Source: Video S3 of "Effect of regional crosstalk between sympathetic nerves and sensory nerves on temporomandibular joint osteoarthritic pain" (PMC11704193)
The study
The authors study pain in temporomandibular joint osteoarthritis, using rodent models and cultured neurons. They ask whether sympathetic nerves and their transmitter norepinephrine (NE) influence sensory nerves, alone or together with local factors such as netrin-1 and prostaglandin E2 (PGE2).

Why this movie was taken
It is one of four live-cell calcium imaging movies of cultured trigeminal ganglion neurons (TGN), prepared from newborn Sprague-Dawley rats: TGN alone, TGN+NE, TGN+PGE2 and TGN+NE+PGE2. This one is the TGN+PGE2 group, identified from its caption and file order. It is a single field, 512 by 512 pixels. Green is the intracellular calcium signal; the indicator is not named in the main text. The moment PGE2 is added, the frame interval and the total duration are not stated. No clock or scale bar is visible in the first and last frames. The file has 100 frames, only about 23 of them distinct, so many are repeats.

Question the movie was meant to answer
Does the calcium signal in cultured trigeminal ganglion cells change in the PGE2 condition, and if so, in which cells, when and how?

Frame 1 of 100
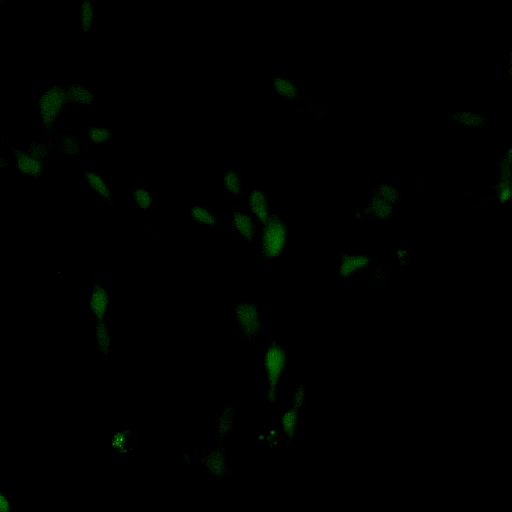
The cultured trigeminal ganglion cells appear to be at rest, holding cytosolic calcium low: most somata give a dim, even indicator signal, and none stands out with the intense glow of a large calcium rise. Cells normally maintain this state by pumping calcium out or into the endoplasmic reticulum, so opening membrane channels or releasing the store raises the signal quickly. Because the indicator is unnamed and probably not ratiometric, the modest differences between cells may reflect dye loading, thickness or focus as much as calcium.

The population is probably mixed. Plump oval or teardrop somata, some tapering into a short process, could be neurons, while slender spindle cells could equally be glia or fibroblasts. In other newborn rat trigeminal cultures, glia outnumber neurons and Schwann cells are the bipolar ones [PMC12034302]; no marker separates the types here. A few speckled, fragmented bodies look like dying cells or dye trapped in organelles, and make poor reporters.

The experiment asks whether PGE2, an inflammatory lipid, changes calcium. In brain neurons, EP1 activation raises calcium [PMC3791386]. Rat spinal sensory neurons express EP1 too, but there EP3C and EP4 carry the cAMP signal that sensitizes them [PMC2063498], so PGE2 may prime a neuron without itself causing a large transient. Since the addition time is unknown, this frame is only a provisional baseline.

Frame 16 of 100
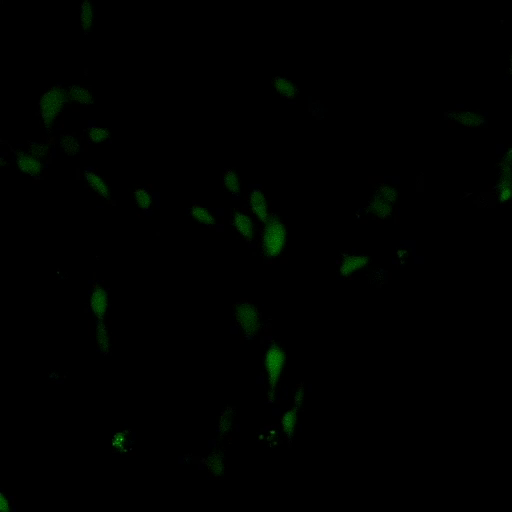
The cells are still holding cytosolic calcium near its starting level: the plump, tapering candidate neurons and the slender neighbours keep about the same indicator signal, with no transient in a single cell and no wave passing between touching cells. This suggests that calcium entry and leak remain balanced by extrusion and uptake into stores. The speckled bodies also stay bright and fixed, which fits trapped dye or dying cells better than active calcium signalling.

The steadiness makes the first frame a more credible baseline, but it does not show that PGE2 is ineffective. The drug may not have been added yet, or it may be acting through cAMP, which this indicator does not report. Because many frames are repeats, this stretch probably holds only a few independent samples, so brief spikes could have been missed.

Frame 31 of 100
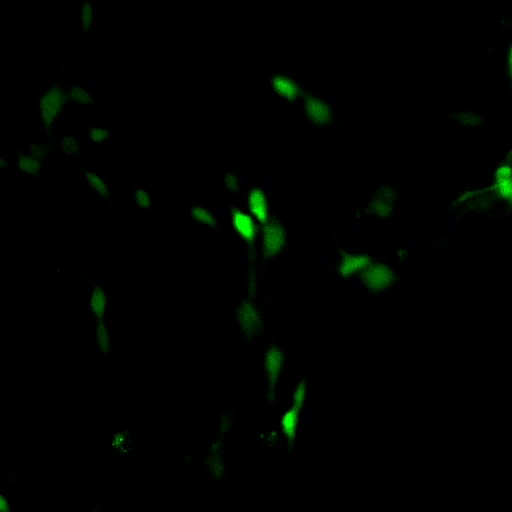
A subset of the cells has now raised cytosolic calcium, one after another rather than together, soon after what was probably the drug addition. By frame 21 most cells' images had tightened abruptly, some brightening slightly and others dimming, which suggests a focus shift more than calcium. The companion movies with NE or NE plus PGE2 jump at the same point and the untreated culture does not, so solution probably went in between frames 16 and 21.

Calcium then rises in place. At frame 26 the edge group with its processes and a rounded soma beside the angular cell have responded, while one slender cell of the central cluster and the angular cell are starting. By frame 31 a second slender cell, the upper pair and the lower spindle pair are strongly raised, and a straight process between the cluster and the diamond-shaped soma below comes into view. The rounded soma and one of the upper pair were almost dark before. The plump central soma and most far-side cells hardly change, so the focus shift does not explain these rises.

This timing would fit PGE2 acting perhaps through EP1-linked store release or calcium entry, with responders set by receptor expression. A spreading drug front or ATP from neighbours could also stagger the onsets. Slender responders may be glia, so this is not yet a purely neuronal response.

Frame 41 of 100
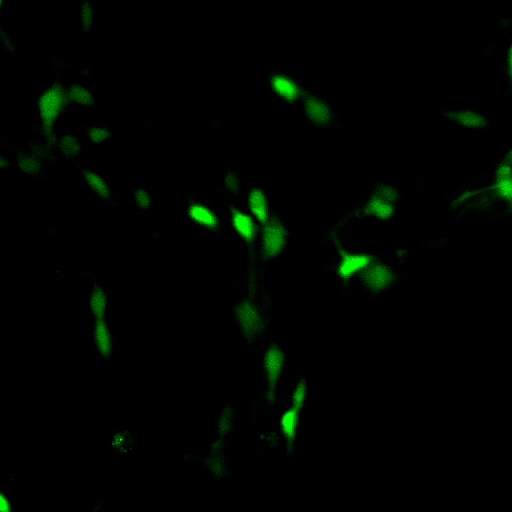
The calcium response is still recruiting cells, while recovery has begun only in some of the earliest. A small oval cell beside the central cluster rises abruptly, the angular cell climbs in steps, and both stay high. The rounded soma touching the angular cell is still rising slightly, whereas one cell of the edge group has already lost about half its signal and its companion has begun to dim. Each cell therefore seems to run its own time course, probably set by its receptors, store release and the speed of its calcium pumps.

The large tapering candidate neuron on the far side, the lower cell of the spindle pair on that side and an isolated slender cell near the edge group also rise. Far-side cells generally respond later than those near the edge group, as a spreading drug front would predict, but the isolated cell lies close to the early responders and still fires late, which weakens a front as the sole cause.

The angular cell's curved process, reaching toward two rounded somata, lights up first at the angular cell's end in frame 36 and along the rest in frame 41, while the nearer of the two somata climbs. Calcium may be spreading outward along the process. Signalling along this contact is possible, but the nearer soma had already begun a small rise, so independent responses would look much the same.

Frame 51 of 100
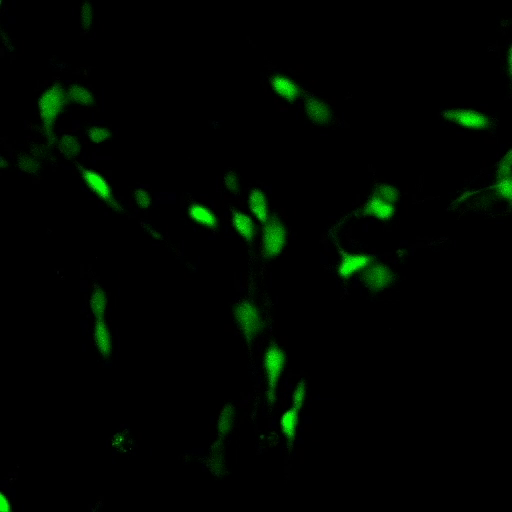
The calcium response is passing to slower cells as early responders recover. A slender cell on the far side raises calcium stepwise, and the isolated slender cell by the edge group climbs quickly and stays high. The nearer of the two rounded somata at the end of the curved process completes its rise, and its partner follows more weakly. The teardrop cell, the diamond-shaped soma below the central cluster and an oval cell beneath them rise more modestly. Meanwhile the slender cell touching the plump central soma declines steadily, probably by extrusion and store refilling.

As the far-side slender cell rises, a long, thin process with a bead-like swelling becomes detectable in line with it. The process did not grow; its signal crossed the detection limit. By frame 46 the bead is already close to its maximum, when the soma's rim and the stretch next to it are only about half way. Calcium could be entering the process first and reaching the soma later, but a thin process also fills faster for its volume. The beaded shape suggests a neurite, so slender responders need not all be glia.

The plump central soma is a slow responder: it has climbed over successive samples to about twice its starting signal. Such gradual rises would fit slow entry or second-messenger signalling better than single spikes, though sparse sampling hides the true kinetics.

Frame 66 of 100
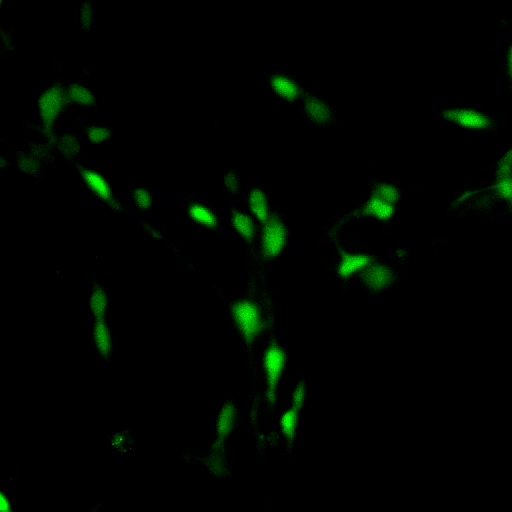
The culture is now in a mixed late phase: a few slow cells are still loading cytosolic calcium while many earlier responders clear it. The diamond-shaped soma below the central cluster makes the largest rise, climbing over successive samples rather than in one jump, and its side branch and thin downward process become easier to detect. The oval cell beneath it also rises, later and less, and the teardrop cell and plump central soma continue to climb gently. Such ramps fit continued entry or repeated store release outpacing extrusion, probably not a single brief action potential.

Meanwhile the large tapering candidate neuron on the far side, the slender cell touching the plump central soma and the angular cell dim gradually. Pumping and store refilling could explain this; bleaching may contribute, but it cannot produce the simultaneous rises. The small oval cell also begins to dim but remains high, so recovery is cell-specific.

The diamond soma's branches support a neuronal identity without proving it. In other trigeminal cultures depolarized with potassium, neurons gave fast transients and glia delayed, sustained rises [PMC12034302], so the slow ramp itself points no more to a neuron than to glia. The delayed rise could be a direct PGE2 response or a secondary signal from neighbours.

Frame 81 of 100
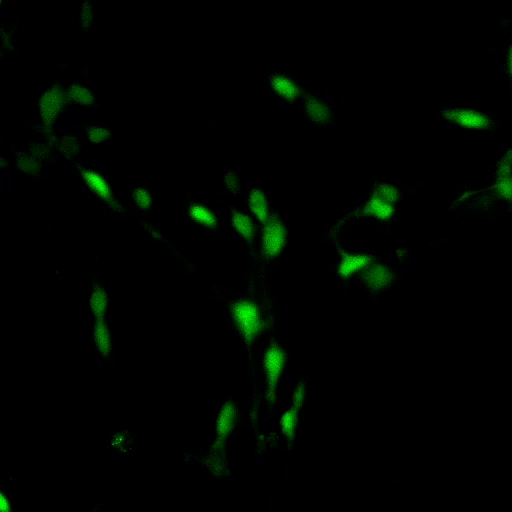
Recruitment has stopped, and the culture is settling into slow, partial recovery: no resting cell makes a new abrupt rise. The diamond-shaped soma tops out around frames 71 to 76 and is just beginning to turn down, while the oval cell beneath it is still climbing, by about a quarter. Calcium can stay raised this long only if continued entry or repeated store release matches extrusion, or if clearance is slow, since a single store discharge would normally be cleared.

The teardrop cell, which peaked at the start of this stretch, loses about a fifth of its signal, and the large tapering candidate neuron on the far side loses more than a quarter. The isolated slender cell by the edge group eases only slightly, and the angular cell levels off. Untreated cells in the companion movie typically lost about 4% over the same stretch, so, if the illumination matched, bleaching could explain the smallest fades but not the larger ones. These probably reflect pumping, store refilling and receptor desensitization.

The far-side slender cell and its beaded process remain clearly detectable, consistent with calcium still being raised there. Without a known washout time, the slow decline cannot be tied to PGE2 remaining present or being lost.

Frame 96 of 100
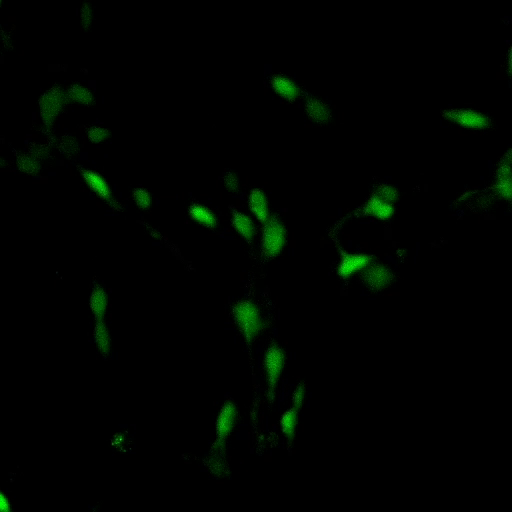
Recovery now includes most of the late responders. The diamond-shaped soma clears calcium over successive samples, losing over two-fifths of its signal, and its side branch and downward process fade with it. The teardrop cell and the lower cell of the far-side spindle pair fall by more than a third. The oval cell beneath the diamond soma does not follow: it reaches its peak and holds it to the end, at many times its starting signal.

Extrusion and store refilling are probably overtaking a waning influx or release in the falling cells, perhaps as receptors desensitize. Untreated cells typically lost about 7% over the same stretch, so bleaching can account for only part of the shallow fades and not for the steep ones. The angular cell also stays level, while the small oval cell beside the central cluster loses somewhat over a tenth; all three remain well above their starting signal, so recovery is incomplete and cell-specific. The far-side beaded process dims, but its bead keeps about two-thirds of its peak signal; the fading of the thinner stretches need not mean retraction.

No new cell joins. The culture thus shows staggered, mostly slow calcium rises that the untreated companion culture lacks. Without a matched vehicle or receptor blocker, this supports a PGE2 effect but does not prove it.

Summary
Cells in this trigeminal ganglion culture keep cytosolic calcium low by pumping it out or into stores, and a rise means that entry or release has outpaced removal. They stayed at baseline through frame 16. A focus-like jump by frame 21, shared with the two other drug movies but not the untreated one, probably marks solution addition. By frame 26 the edge group and the rounded soma beside the angular cell had raised calcium; by frame 31 the upper pair, two slender cells of the central cluster and the lower spindle pair had joined. Between frames 31 and 51 recruitment spread to the angular cell, the small oval cell, the isolated slender cell and several far-side cells, while the earliest responders declined. The teardrop, diamond-shaped and plump central somata ramped slowly, peaking between frames 66 and 76. About 32 of 39 outlined cells or cell parts rose clearly. By frame 96 most were dimming, but the oval cell beneath the diamond soma held its peak. Responses were asynchronous, sustained and cell-specific, probably reflecting differences in receptors, stores and clearance. Real durations are unknown.

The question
Yes for the change, only partly for its cause. Most cells brighten, generally earlier near the edge group and later on the far side, and recover incompletely. By the same criterion, clear rises occurred in 2 of 17 outlined cells in the untreated culture, 3 of 38 with NE, and all 64 with NE plus PGE2, where most rose almost together by frame 26. The NE movie shows the same jump at frame 21 with few later rises, so adding solution is unlikely by itself to explain the response here, and the untreated cells' slow fade shows that imaging alone does not cause it. Each condition is one field, there is no PGE2 vehicle control, and the addition time is inferred. The movie cannot separate EP1-linked release from calcium entry or ATP signalling, nor establish that responders are neurons. With 20 distinct time points, each repeated five times, onset order is approximate and brief transients could be missed.

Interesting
First, the beaded process in line with the far-side slender cell is near its maximum by frame 46, when the soma's rim is only about half way. Calcium spreading from neurite to soma is possible, but a thin process fills faster; low confidence. Faster imaging and a neuronal marker would test it.

Second, the angular cell's curved process lights up from the angular cell's end outward (frames 31 to 46) toward two rounded somata, the nearer rising mainly between frames 36 and 46 and its partner later and less. I am fairly confident of the order along the process, but not of transmission, since the nearer soma had begun a small rise earlier. ATP-receptor or gap-junction blockers would help.

Third, recovery differs between cells: the oval cell beneath the diamond soma keeps nearly all its rise and the angular cell levels off after about frame 76, while the teardrop and tapering cells lose most of theirs. I am confident of the difference, but not its cause: continued entry, slow clearance or a dye effect. Removing external calcium, depleting stores, washing out PGE2 and blocking EP receptors would separate these.

